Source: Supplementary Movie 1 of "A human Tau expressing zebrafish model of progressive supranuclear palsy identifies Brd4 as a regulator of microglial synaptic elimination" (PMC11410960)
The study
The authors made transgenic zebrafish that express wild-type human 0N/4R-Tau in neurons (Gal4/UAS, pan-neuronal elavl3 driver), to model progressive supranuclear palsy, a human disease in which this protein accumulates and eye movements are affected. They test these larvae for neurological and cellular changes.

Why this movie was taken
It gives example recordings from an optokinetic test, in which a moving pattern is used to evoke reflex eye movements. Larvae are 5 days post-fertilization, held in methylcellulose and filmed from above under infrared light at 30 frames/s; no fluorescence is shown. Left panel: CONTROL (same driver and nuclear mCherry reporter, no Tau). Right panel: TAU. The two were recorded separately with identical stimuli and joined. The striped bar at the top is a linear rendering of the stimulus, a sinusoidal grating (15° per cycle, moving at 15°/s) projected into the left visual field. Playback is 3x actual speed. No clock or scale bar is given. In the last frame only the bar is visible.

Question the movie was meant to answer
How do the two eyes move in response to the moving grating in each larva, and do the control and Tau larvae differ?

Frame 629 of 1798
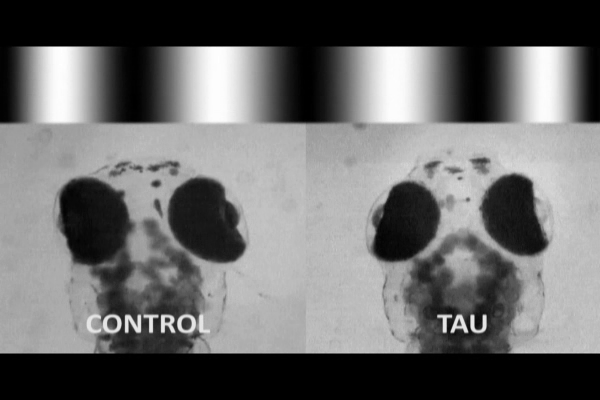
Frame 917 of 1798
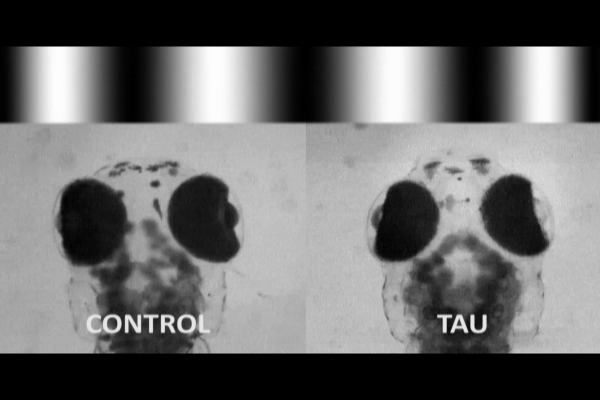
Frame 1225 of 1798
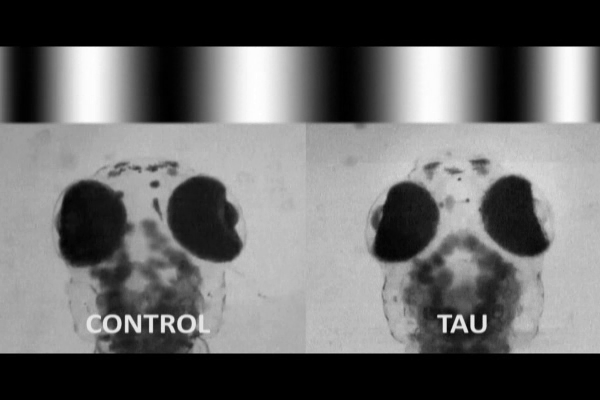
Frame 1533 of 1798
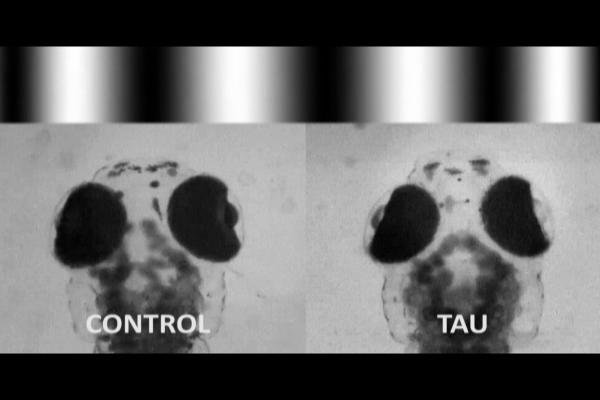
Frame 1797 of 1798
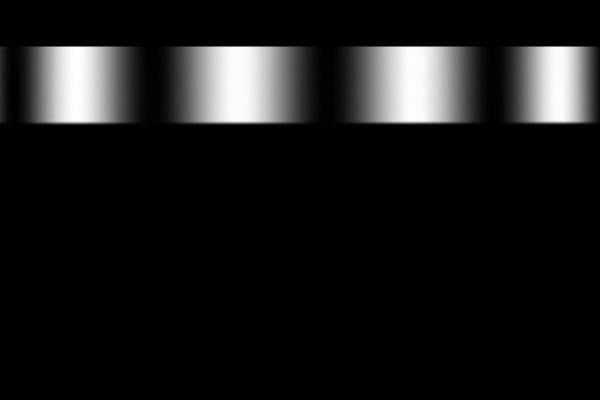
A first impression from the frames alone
A late, very slow movement of both Tau eyes goes in the direction a reset would take. Seen in frames: the right eye turns nasally by 2–3°, mostly within about 15 frames, and the left eye eases temporally by about 2° over the interval. Earlier notes called this opposite to following and slightly convergent. Both directions also match the conjugate quick phase expected for this drift (left temporal, right nasal). Inference: it could be an abortive or extremely slowed reset, a leaky position-holding signal letting the nasal left eye relax, or a small vergence or drift event. Assuming 0.1 s per frame, the right-eye shift takes about 1.5 s, far slower than an ordinary saccade. Slow saccades are a known feature of progressive supranuclear palsy, so the distinction matters.

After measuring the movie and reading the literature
Tau fish's eyes slip, mostly not together
Late in the recording of one Tau fish both eyes slip about 2 degrees in the direction a reset would take, but the sudden part of the right eye's movement comes after the left eye has stopped, so this one event does not look like a slowed reset of both eyes.

What could not be tested comes first: there is one Tau larva, one event, no darkness and no neural recording. The cause of the movement is therefore unknown.

The movement itself is real. By frames 1675-1705 the right eye has turned nasally by 2.2-2.5° and the left temporally by about 2°, with agreement from the slope of each eye's flat edge. The head did not turn.

If this were one slow reset, the eyes should start together. The left eye makes a single gradual change with its midpoint near frame 1577-1585 and is essentially finished by 1620. The right eye's distinct 1.3° step is centred on 1664, and at that time the left eye shows no change beyond its usual jitter by registration or edge. In the control larva, 10 of 10 right-eye quick phases were accompanied by one in the left eye, and 9 of 10 were complete within one sampling interval, so the method sees shared resets when they occur. No new following phase begins afterwards.

Some measurements point the other way. About 0.6° of slow right-eye movement between 1560 and 1620 overlaps the left eye's return in time and direction, so a small shared drift remains possible. The zero velocity correlation is weak evidence, because the eyes were moving little. The less precise moment measure gives a left change of 0.3-0.5° at the step. A codec refresh at frame 1666 falls inside the step; movement had begun by 1663 and the new position lasts, but the duration, and hence any saccade speed, is unreliable.

The best reading is slow slipping in a larva whose following has stalled. The left eye's return resembles the leaky, separately controlled eye holding known in wild-type larvae, or the fading of following under prolonged stimulation; an exponential fits it to frame 1680 and fails afterwards. Neither explains the right eye, which moves away from centre, as it had done through much of the movie, including two steps of about 1° in the following direction near frames 655 and 739.

The paper reports loss of saccades (12 of 23 Tau larvae) and of concordance between the eyes, repeated in S27 and S39 for saccades. Its example trace is from another larva, and this event is not described. Loss of quick phases with tonic deviation is the classic sign in human saccadic gaze palsy. What remains new is the timing of one small slip. High-speed recordings of many Tau larvae with a dark period would decide whether slow saccades exist.

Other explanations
1. Very slow conjugate quick phase (PSP-like slow saccade). For: direction fits both eyes, and about 0.6° of slow right-eye movement overlaps the left's. Against: main step unshared, left finished first, no new following phase afterwards. About 8%. 2. Fading following drive under sustained stimulation: fits the left eye, known in wild type; not separable from leak and largely inside the best explanation; as a distinct cause about 15%. 3. Small monocular right-eye event, including a slowed monocular saccade: fits the isolated step; one event, straddling a codec refresh. About 12%, of which about half for the saccade form. 4. Vergence: left moves temporally, so net vergence changes by about 0.3° only. Under 5%. 5. Artefact: head is still and three measures agree; the refresh at 1666 may sharpen the step but cannot explain a persistent change. Under 5% as a full explanation.

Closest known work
Nearest: PMC5050213 (opened): wild-type larvae in darkness show centripetal, disconjugate drift from leaky integrators modelled separately for each eye. Same: slow, unequal drift of the two eyes. Different: darkness, after saccades, wild type; does not explain a right eye moving away from centre. PMC6910917 (opened): following velocity falls during sustained stimulation in wild type. PMC8209155 (opened): uncoupled slow movement is not unusual in fish; monocular saccades in larvae required unnatural stimuli. PMC7618497 (opened): larval saccades obey a main sequence, plateau about 700°/s for conjugate saccades. PMC5572401 (opened): in saccadic gaze palsy the classic optokinetic sign is lost quick phases with slow tonic deviation. PMC11410960 (source, opened): loss of saccades and of interocular concordance in this line. Left as new: only the time course of one small event in one larva. Five searches showed no report of slowed saccades in a Tau animal model.

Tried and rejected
Head rotation or jolt: only clear jolt is near frame 1015. Threshold dependence: none that matters. Single logistic fit of the whole right-eye change over 1500-1720: unstable, midpoint interval 1637-1720, because the change has a slow part and a step; reported separately instead. Simple exponential leak of the left eye: better than a line to 1680, fails afterwards. Velocity correlation as proof of uncoupling: dropped, low power. First-draft statement that all control quick phases finish in one interval: corrected to 9 of 10. Fig. 6b as the same larva: rejected. Control left eye at threshold 75 merged with brain and was discarded.

